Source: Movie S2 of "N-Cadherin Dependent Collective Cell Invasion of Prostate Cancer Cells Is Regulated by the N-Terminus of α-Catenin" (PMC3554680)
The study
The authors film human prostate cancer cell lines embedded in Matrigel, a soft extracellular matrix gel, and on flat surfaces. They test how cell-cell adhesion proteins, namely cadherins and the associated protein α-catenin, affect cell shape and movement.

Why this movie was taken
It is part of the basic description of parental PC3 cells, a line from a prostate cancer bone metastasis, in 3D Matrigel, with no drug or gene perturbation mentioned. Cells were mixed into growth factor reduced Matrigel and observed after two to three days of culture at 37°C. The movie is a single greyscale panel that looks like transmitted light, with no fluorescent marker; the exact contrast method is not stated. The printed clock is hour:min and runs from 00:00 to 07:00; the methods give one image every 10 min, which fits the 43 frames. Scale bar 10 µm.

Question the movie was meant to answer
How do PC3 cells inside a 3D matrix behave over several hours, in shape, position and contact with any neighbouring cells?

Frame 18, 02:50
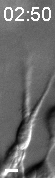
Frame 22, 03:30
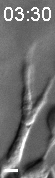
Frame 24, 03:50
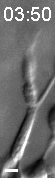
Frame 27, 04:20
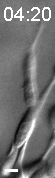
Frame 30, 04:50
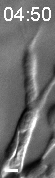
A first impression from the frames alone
Rear release recurs one cell at a time at roughly regular intervals near the same site. Seen: a rounded or oblique rear, with strands behind it, emerges near the base about four times: around 02:20, 04:00, 05:10-05:20 and 06:50. The spacing is about 70-100 min, and each new rear appears in roughly the same stretch of shaft before hauling forward. Inference: the chain may be fed by a stepwise relay in which departure of one cell triggers contraction of the next, through release of space, loss of tension or a contact cue. Four events in one chain cannot establish a rhythm, and cell borders are uncertain.

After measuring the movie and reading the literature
Cancer cells leave a cluster in file
In one movie, three tails, probably of three prostate cancer cells, pull out of the same cluster one after another and a fourth begins to, roughly 60 to 110 minutes apart; cells of this length and speed moving in file could give such timing, and nothing shows that one departure triggers the next.

When PC3 cells leave a group through soft matrix, does one tail's departure trigger the next? The tests that would answer this (cell labels, a myosin reporter, stalling the cell ahead, many chains) cannot be run here. The movie supports the order, not the trigger.

Three of four claimed tails leave the base and advance along the shaft; the fourth moves only about 3 µm before the film ends. The first is visible from the start and sits nearly still for over two hours, then moves from about 02:20. The second starts near 03:50-04:00, the third near 05:00, the fourth near 06:40. They cross a fixed line about 85, 60-75 and 100-110 minutes apart, the ranges reflecting two tracking settings that disagree on the third tail. First and second, and second and third, are visible together, so there are at least three edges. That these are three cells is inference.

The regularity carries little weight. The spread is 0.15 in one reading (95% interval to 0.94) and about 0.28 in the other. The first reading beats a Poisson process (P 0.019), but not one with a minimum spacing (P 0.13), and cells in file must have one. The paper's cluster speed of about 18 µm/h, my 16-28 µm/h for these tails, and lengths of 27-50 µm read by eye in Movie S3 predict one cell every 60-190 minutes. That fits, but the range is too broad to be a real test. The shared site is partly where tails become visible above the crowded base and scale bar.

Some measurements sit badly with simple queueing too: the third tail stalls part-way, cells overlap side by side, and the kymograph of Movie S5 includes a backward-moving line. Others give a relay no help: the distance to the tail ahead differs between events, and no departure is seen before the first. A relay is not excluded.

In S5, the migratory PC3n clone, two of five seeded edges advanced, with no steady interval. The non-migratory lines show no lengthening chain in sampled frames, which does not test the relay.

The source shows this sequence as hourly stills in Fig 1C and plots speed and displacement in Fig 1D; I found no tail timing in its text. Figs 3-6 were not opened. Chains, trains, 3D rear retraction and flow within strands are known separately. I judge this ordinary file migration, with the relay an untested idea.

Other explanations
1. Stepwise relay, departure of one cell triggering contraction of the next (about 8%). For: order, and the Poisson P of 0.019 in one reading. Against or neutral: queueing gives the same order; the gap to the rear ahead differs (about 39, 23-26, 25-34 µm); no earlier departure is seen during the two hours before rear 1 moves, though one before filming or outside the crop is possible. Not excluded.
2. Edges of overlapping cells read as rears, or the same cell counted again (about 7%; higher for event 4). For: side-by-side L-shaped borders at f29-31 and f42-43, transmitted-light projection, tracker jumps to neighbouring edges. Against: rears 1 and 2 are visible together at f24-25 and rears 2 and 3 at f31-37, so there are at least three edges; three edges are not proof of three cells.
3. Intrinsic clock in each cell or in the base (about 5%). For: CV 0.15 in one reading. Against: three intervals, CV 0.28 in the other reading, no regular interval in S5.
4. Imaging artefact (drift, splice): not favoured; rears move relative to the rest of the shaft and frame differences show no duplicated frame. Focus blur does affect the upper shaft.

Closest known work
Nearest: PMC3554680 (source, opened): the same movie, reported as collective migration of PC3 clusters. What is left as new is only the approximate timing of three to four tail departures in one chain; the relay is untested.
PMC3367809 (opened, passages read): follow-the-leader neural crest chain model; same head-to-tail chains with contacts made and broken; treats directional bias and protrusions, no departure interval in the passages read.
PMC13117676 (opened, passages read): one-cell-wide trains of MDCK and MS-1 cells; measures branch choice and finds coupling localised near the front; no rear timing in the passages read.
PMC6863396 (opened, passages read): fast retraction of a rounded rear in 3D matrix through caveolae, Ect2 and RhoA; same single-cell rear event, not tested along a chain in the passages read.
PMC11348062 (opened, passages read): forward flow of cells within 3D invading strands; cell-cycle and energy driven.
PMC7213982 (abstract only): contact following locomotion in Dictyostelium.
Searches in checks returned no report of a timed rear-release relay in cancer chains; a limited search.

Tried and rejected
Straightened-axis kymographs of S2: diagonal tracks clearest for rears 1 and 2, fainter and broken for 3 and 4. Large-template tracking failed for rear 1 from f20; the small template failed after f22, so its later positions are by eye. Tracks of rear 3 disagree by about 6 px at f31-32 and again after f39; both readings are now reported, which widens the intervals and weakens the regularity. S5 kymograph and tracking: 2 of 5 seeded edges advanced; the kymograph also holds a line running backwards about f13-20, unlike one-way file movement; no interval statistic claimed. Poisson comparison rejected as a test of a clock because cells have finite length. Changed from the first draft: wider intervals, gap ranges and speeds; the late S5 advance added; the S3 first frame no longer called untreated, since the moment of EDTA addition was not checked.

